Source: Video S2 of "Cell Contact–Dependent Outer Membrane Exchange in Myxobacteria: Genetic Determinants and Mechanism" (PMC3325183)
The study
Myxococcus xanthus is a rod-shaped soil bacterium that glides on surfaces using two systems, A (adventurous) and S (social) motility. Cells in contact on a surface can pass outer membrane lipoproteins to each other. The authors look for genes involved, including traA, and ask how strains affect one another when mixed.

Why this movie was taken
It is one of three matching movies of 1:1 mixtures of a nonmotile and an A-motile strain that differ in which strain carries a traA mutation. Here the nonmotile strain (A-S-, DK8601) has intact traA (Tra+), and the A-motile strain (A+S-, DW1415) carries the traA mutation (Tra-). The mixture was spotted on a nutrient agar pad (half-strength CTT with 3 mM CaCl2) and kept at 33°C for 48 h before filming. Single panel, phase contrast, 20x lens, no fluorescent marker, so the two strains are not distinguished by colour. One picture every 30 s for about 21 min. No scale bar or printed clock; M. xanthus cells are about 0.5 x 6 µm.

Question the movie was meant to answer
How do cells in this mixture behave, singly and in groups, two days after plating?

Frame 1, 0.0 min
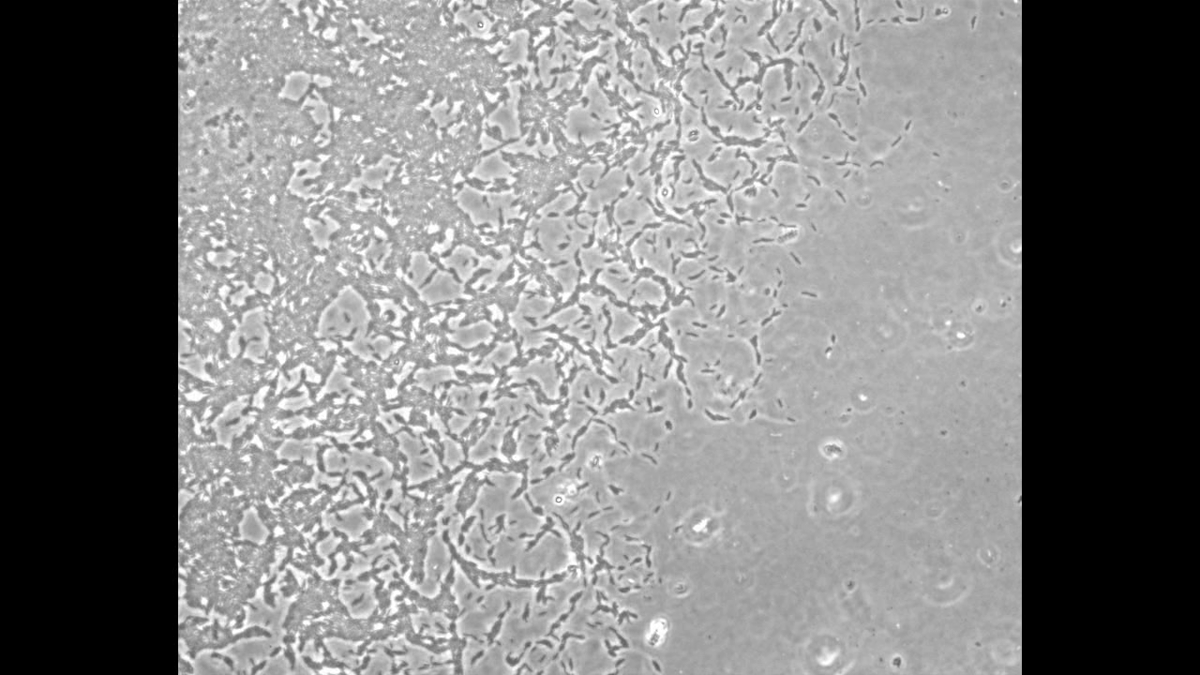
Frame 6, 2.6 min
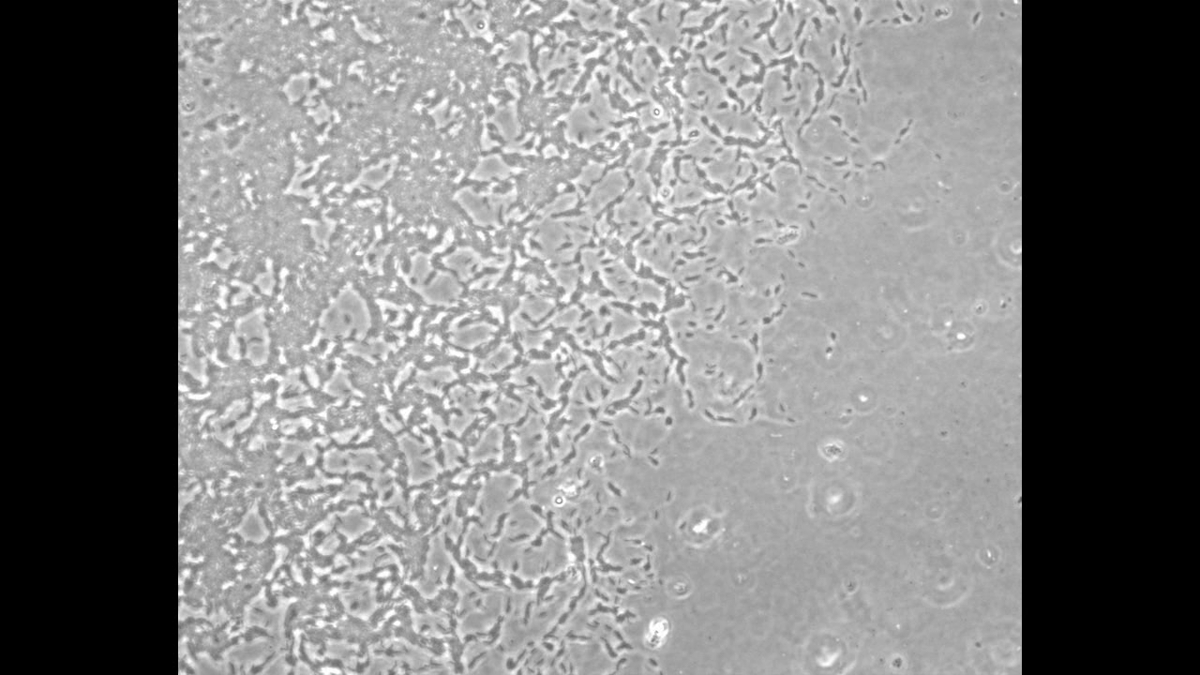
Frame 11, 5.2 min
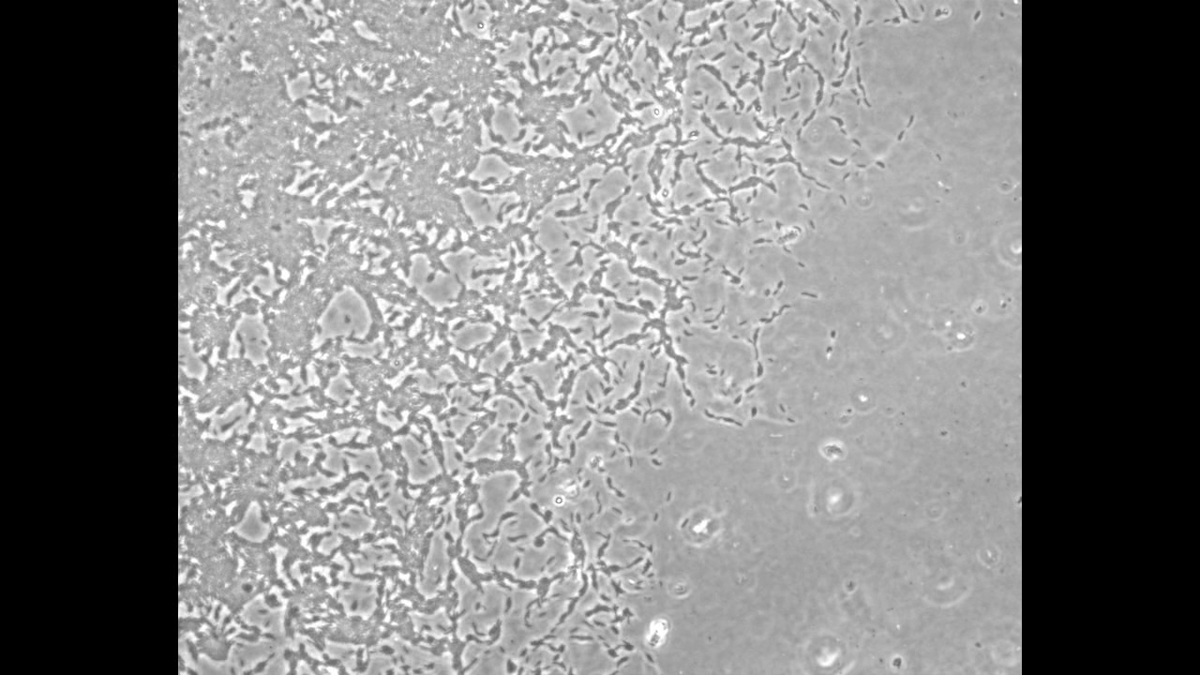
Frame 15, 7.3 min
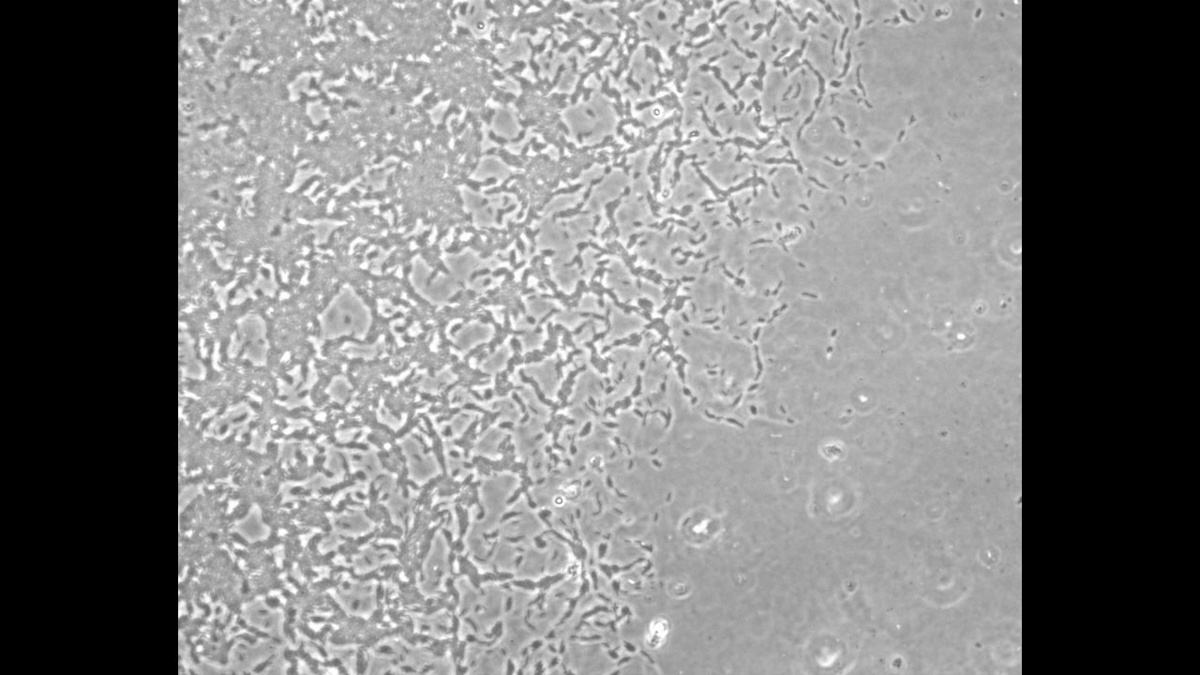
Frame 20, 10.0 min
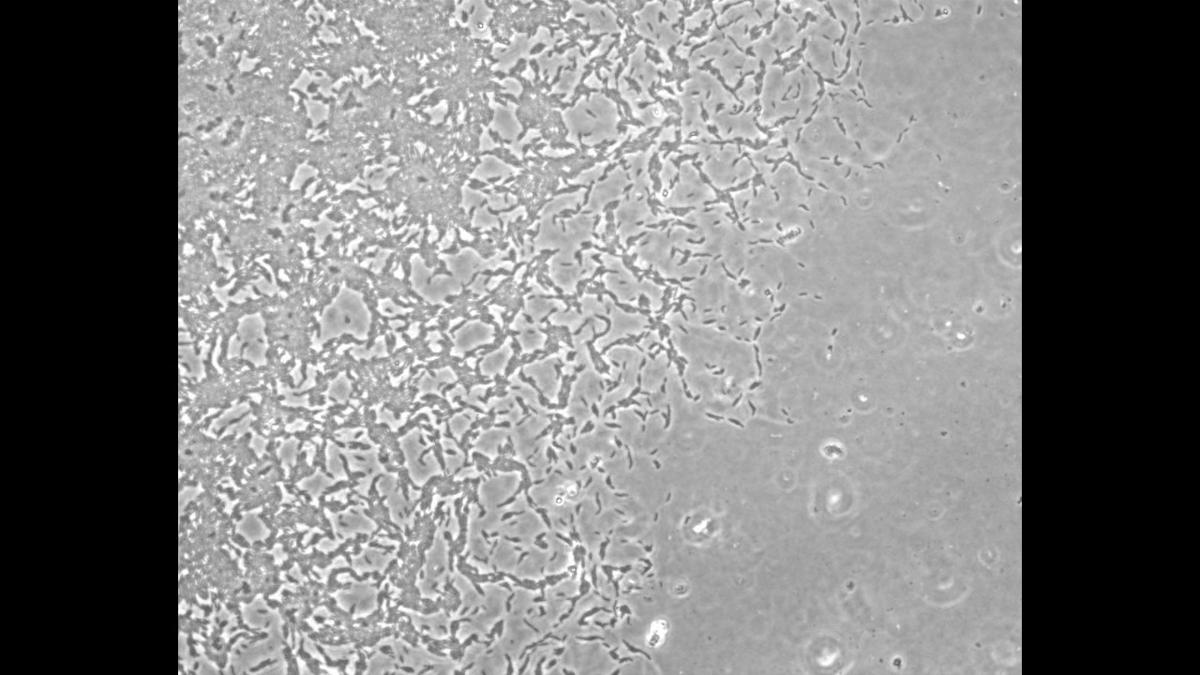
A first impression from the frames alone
A lone rod creeps outward in one direction at about a tenth of usual gliding speed. Seen (measured in the notes): the outer member of the pair moves about 9 µm from its partner over 21 min, in steps of about 1 µm per 2.6 min at late times, while its length stays the same. That averages about 0.4 µm per minute, against about 4 µm per minute cited in the notes for A-motile cells on agar. No neighbour is in contact to push it, and growth is excluded by its constant length. Inference: this looks like neither a normal A-motile cell nor a nonmotile one. It could be an A-motile cell with few working motors or strong adhesion, frequent short reversals averaging to slow drift, or passive drag by shrinking liquid or slime. A slow state would break the simple two-class reading of movers and non-movers.

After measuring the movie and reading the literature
A slow lone rod among similarly slow neighbours
One lone bacterium really does creep steadily away from its neighbour at about half a micrometre per minute, but 17 of 70 other isolated-cell tracks at this colony edge fall in the same speed range, so a special in-between state is not needed to explain it.

What cannot be tested comes first: the two strains carry no marker, there is no scale bar, and temperature on the stage is not given. So which strain this rod belongs to, and why it is slow, stay open.

The motion is real, in one cell. Two short rods lie on bare agar ahead of the front. Their separation grows from 12.6 to 28.4 px while the outer rod keeps its length. About 60 static specks move 1.2 px in the other direction. Corrected, the rod travels 19.6 px in 21 min, about 0.48 um/min at an estimated 0.51 um per pixel. Only 1 of 40 steps goes backwards, at a refocusing jump. Its speed varies between 0.26 and 0.74 um/min, and it moves within 12 degrees of its long axis in all 8 time blocks. This fits gliding, and does not fit growth, general drift or cancelling fast runs.

The claim that it is neither a mover nor a non-mover is not supported. Among 70 other isolated tracks in the same outer zone, 7 are faster, 17 lie between 0.3 and 0.7 um/min, the 30 moving ones have a median of 0.38, and none averages 2 um/min. The tracker could see fast cells: 19 of 20 pasted-in rods were recovered at the right speed, including 4 of 4 at 4 um/min. The first reader compared the rod with a published speed; within its field it is among the faster net movers.

Some results go the other way. Tracks are pieces, not cells. Only 9 other isolated cells were followed for at least 35 frames; none beat this rod's net speed and only 1 was as straight. Twelve of the 70 tracks had bursts above 1 um/min, which this rod's blocks lack. In the matching Video S3 only 2 of 35 isolated tracks are alike, and none of the 17 longer ones. A bright streak behind the rod appeared on one stretch of path and not clearly on another. A steady low-power state therefore keeps a small probability, and I make no claim about Video S1, whose scale differs.

The paper calls single-cell motility in this mixture robust and gives no speeds in the passages read. Figure 7 shows colony edges only and Figure 8 sporulation. The nearest paper I opened reports single pilA- cells at 2.30 um/min and a motor-coupling mutant at 0.88 um/min with reversals. What remains is one steady slow cell, a minor variant of known gliding. I score it low.

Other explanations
1. A distinct low-power or sticky state (few working motors, strong adhesion): not needed by the speed distribution but not excluded, given the steadiness and absence of bursts; 0.14. 2. Passive drag, drying or drift: about 60 static specks moved 1.2 px the other way and motion follows the long axis within 12 degrees in 8 of 8 blocks; a film acting on one rod is not strictly excluded; 0.05. 3. Fast runs and reversals that cancel: 1 of 40 steps backward; reversals faster than 30 s cannot be seen; 0.04. 4. Nonmotile cell pushed by growth: length constant and the gap opens; 0.02. A membrane tube or tether to the inner cell cannot be told from slime or phase halo at 20x; it does not bear on the speed.

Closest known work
Nearest opened: PMC11444678. Single pilA- cells on 1.5% agar glide at 2.30 +/- 1.33 um/min (n=46); agmT pilA- cells at 0.88 +/- 0.62 um/min (n=59) with pauses and reversals. Same: slow single-cell gliding. Differs: motor-coupling mutant, different medium and age; this rod is slower and does not reverse. PMC4014417 (opened): takes 4 um/min as mean speed and shows opposing load slows motors. PMC3721248 (opened): gliding cells leave slime with membrane material and separating cells can form tubes. PMC4880591 (opened): A-motile cells at swarm edges glide slowly and leave slime trails. PMC11752065: search result only. Left as new: only this one cell's steady, reversal-free pace of about 0.5 um/min in a 48-h mixture, which is a minor variant.

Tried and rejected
Whole-patch phase correlation for drift: sawtooth jumps at frames 7-8, 15-16, 31-32, replaced by static spots. My first wording that the median neighbour goes equally slowly rested on tracks that were not all isolated; the isolated-only count weakened it. My first wording of a trail about 20 levels bright compared different places. At one and the same place it rose from about 174 to 182-189 (path of frames 23-28), but on the path of frames 13-21 the peak did not rise (about 183 before and after), so a slime trail is only suggested. Video S1 speeds set aside. A check gave no output; a check was saturated.

